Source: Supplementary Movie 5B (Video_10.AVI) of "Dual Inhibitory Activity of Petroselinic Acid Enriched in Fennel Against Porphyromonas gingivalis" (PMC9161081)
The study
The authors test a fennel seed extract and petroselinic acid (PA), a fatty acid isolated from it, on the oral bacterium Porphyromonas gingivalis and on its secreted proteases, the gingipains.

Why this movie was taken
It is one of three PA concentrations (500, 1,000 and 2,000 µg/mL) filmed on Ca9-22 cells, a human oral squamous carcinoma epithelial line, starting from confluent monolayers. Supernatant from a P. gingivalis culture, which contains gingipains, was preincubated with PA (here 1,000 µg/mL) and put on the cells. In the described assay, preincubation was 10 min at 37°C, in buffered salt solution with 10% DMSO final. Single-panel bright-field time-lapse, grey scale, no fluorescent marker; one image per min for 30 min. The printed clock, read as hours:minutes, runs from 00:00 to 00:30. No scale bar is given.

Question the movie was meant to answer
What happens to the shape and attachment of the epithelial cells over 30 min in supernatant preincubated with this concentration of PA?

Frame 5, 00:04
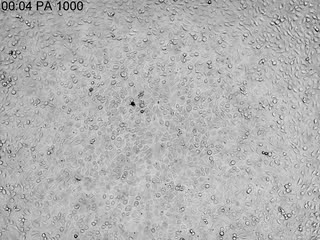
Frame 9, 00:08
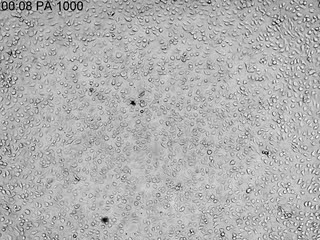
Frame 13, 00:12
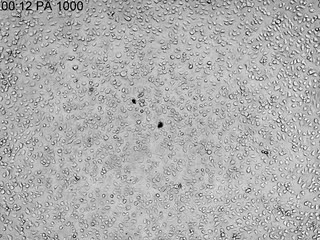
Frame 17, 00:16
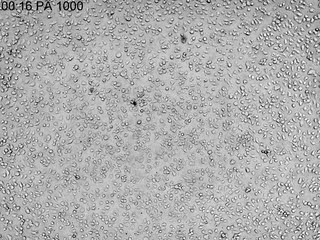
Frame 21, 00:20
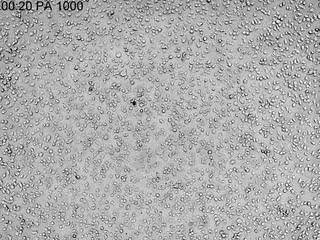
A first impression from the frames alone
Cells lose spreading and neighbour contact but not their place on the dish. The sheet turns into separate small round or short-spindle cells by about 00:08. The field then stays evenly populated to 00:30, with no bared areas and no chains or islands. The earlier notes report that vehicle-control cells (not shown here) round and then gather into moving islands. If so, PA separates two steps that usually run together under protease: retraction, and later release with aggregation. Residual gingipains may cut the accessible cadherins and peripheral integrin contacts but spare the last matrix anchors. Alternatively, PA may make cells stick to the dish, or remove the junctions that would draw neighbours together. The last option would be a change in cohesion rather than protection of attachment.

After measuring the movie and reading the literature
Fatty acid stops cell clumping, not cell rounding
In two of two clearly readable movies of mouth cells given bacterial protease plus a fennel fatty acid, the cells still shrank into small bodies but then stayed almost where they were, whereas in both movies without the fatty acid they pulled into moving islands and bared the dish; the movies cannot tell whether the fatty acid protects or disables the cells.

What cannot be answered comes first: no wash, viability dye, PA-alone well or replicate PA field exists in these movies, so attachment and cause are untested.

What is seen is clear. Without the fatty acid, epithelial cells in P. gingivalis supernatant first shrink and round, then pull into strips and islands and bare the dish (2 of 2 vehicle fields). With petroselinic acid (PA) they round but do not gather (2 of 2 readable PA fields). At PA 1,000 half of the contrast change has occurred by 7.3 min, so the reader's 00:08 is mid-course. Afterwards 160 of 160 tracked patches survive frames 21-31, moving a median 0.19 px; in vehicle about a fifth can be followed. Bare area at 30 min is 0.2% against 24.5% and 18.9%. Some pairs and small groups do form.

I tested whether haze could fake this by planting vehicle frames into PA texture. At worst, planted voids fall to 2.7-3.3% for PA 1,000 and 4.2-6.5% for PA 500, still above the real 0.2% and 0.6%; for PA 2,000 the test is blind, so I drop that count. Planted tracking gives 64-75 survivors, not 160, at PA 1,000.

PA 500 is the strongest case: contrast rises at vehicle pace, about 5 min, yet no gaps open. One measure disagrees: similarity to the early image is lost later than in vehicle (12.3 against about 8 min), partly because vehicle cells also move. Contrast is only a proxy, since it doubles in HEF 640 too, where the sheet stays contiguous.

Incomplete gingipain inhibition, enough to spare the last anchors, leads narrowly as the cause. Injury is close behind: about 3.5 mM fatty acid on serum-free cells, and an isomer toxic to neuroblastoma cells at 400 µM. Stillness does not decide it, because HEF 640 cells are just as still. Altered cohesion is possible.

The source reports dose-dependent blocking of detachment and calls these movies similar to Figure 4F. That figure shows many spread cells at 885 and 1,770 µg/mL, more protective than the movies look. Supplement pages 16-18 hold only opening stills. Rounding then detachment by gingipains is known; what remains new is the split under PA, in two fields.

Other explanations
(B) PA injures cells or stops their motility so they cannot pull together, about 38%. For: about 3.5 mM free fatty acid (calculated) on HBSS-washed cells; near-complete stillness after rounding; oleic acid, a positional isomer, left about 10% viability at 400 µM in neuroblastoma cells (PMC6386356); no viability or PA-alone control found. Against: different cell type and binding proteins; Fig 4F at 885-1,770 µg/mL shows many spread cells, and HEF 640 cells are as still (138/138 kept, 0.16 px) while contiguous, so stillness alone does not mean injury. (C) PA alters cohesion or makes cells stick to the dish, about 10%. For: PA 500 cells touch without compacting. Against: no direct test; small groups do form. (D) Field, density, focus or handling, about 7%. For: one field per dose, unequal contrast, haze that can hide voids. Against: planted controls at PA 500 and PA 1,000; both vehicle fields agree; all 12 PA 1,000 blocks (0-1.1%) lie outside the vehicle block range (9.7-32%), though blocks are not replicates. Simple protection of the sheet does not fit PA 500 or 1,000, where the sheet is visibly lost.

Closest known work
Nearest: PMC9161081 (source, opened): same movies, blocked detachment. Left as new: only the measured split in two PA fields, rounding kept and gathering lost. PMC7198712 (opened): purified gingipains round and detach gingival keratinocytes that stay viable, with mostly adhesion substrates; no PA, no separation of steps. PMC7755767 (opened): mutant with less gingipain activity detaches Ca9-22 less; no fatty acid. PMC5998053 (opened): C18 fatty acid HYA prevents P. gingivalis-induced E-cadherin loss through GPR40; junctions kept rather than lost. PMC6386356 (opened): oleic acid micelle toxicity; supports rival B. PMC9696988 (abstract only): Lactobacillus products against Trichomonas-induced detachment. PMC9241682 (abstract only): petroselinic acid on S. aureus biofilm.

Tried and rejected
Absolute local-SD thresholds returned zero bare area even in vehicle. Per-frame Otsu maps mixed smooth sheet with bare dish. LoG counts and nearest-neighbour distances marked noise. An integer-pixel tracker locked at zero and was replaced. The clustering index is contaminated by the smooth sheet early. The PA 2,000 void result was withdrawn after the planted control failed. The difference-of-Gaussians clock (VehA 3.5, VehB 4.7, PA 500 3.9, PA 1,000 7.2 min) gives the same order. 'PA 1,000 is a slowed vehicle movie' is disfavoured, not excluded, once haze is allowed for.

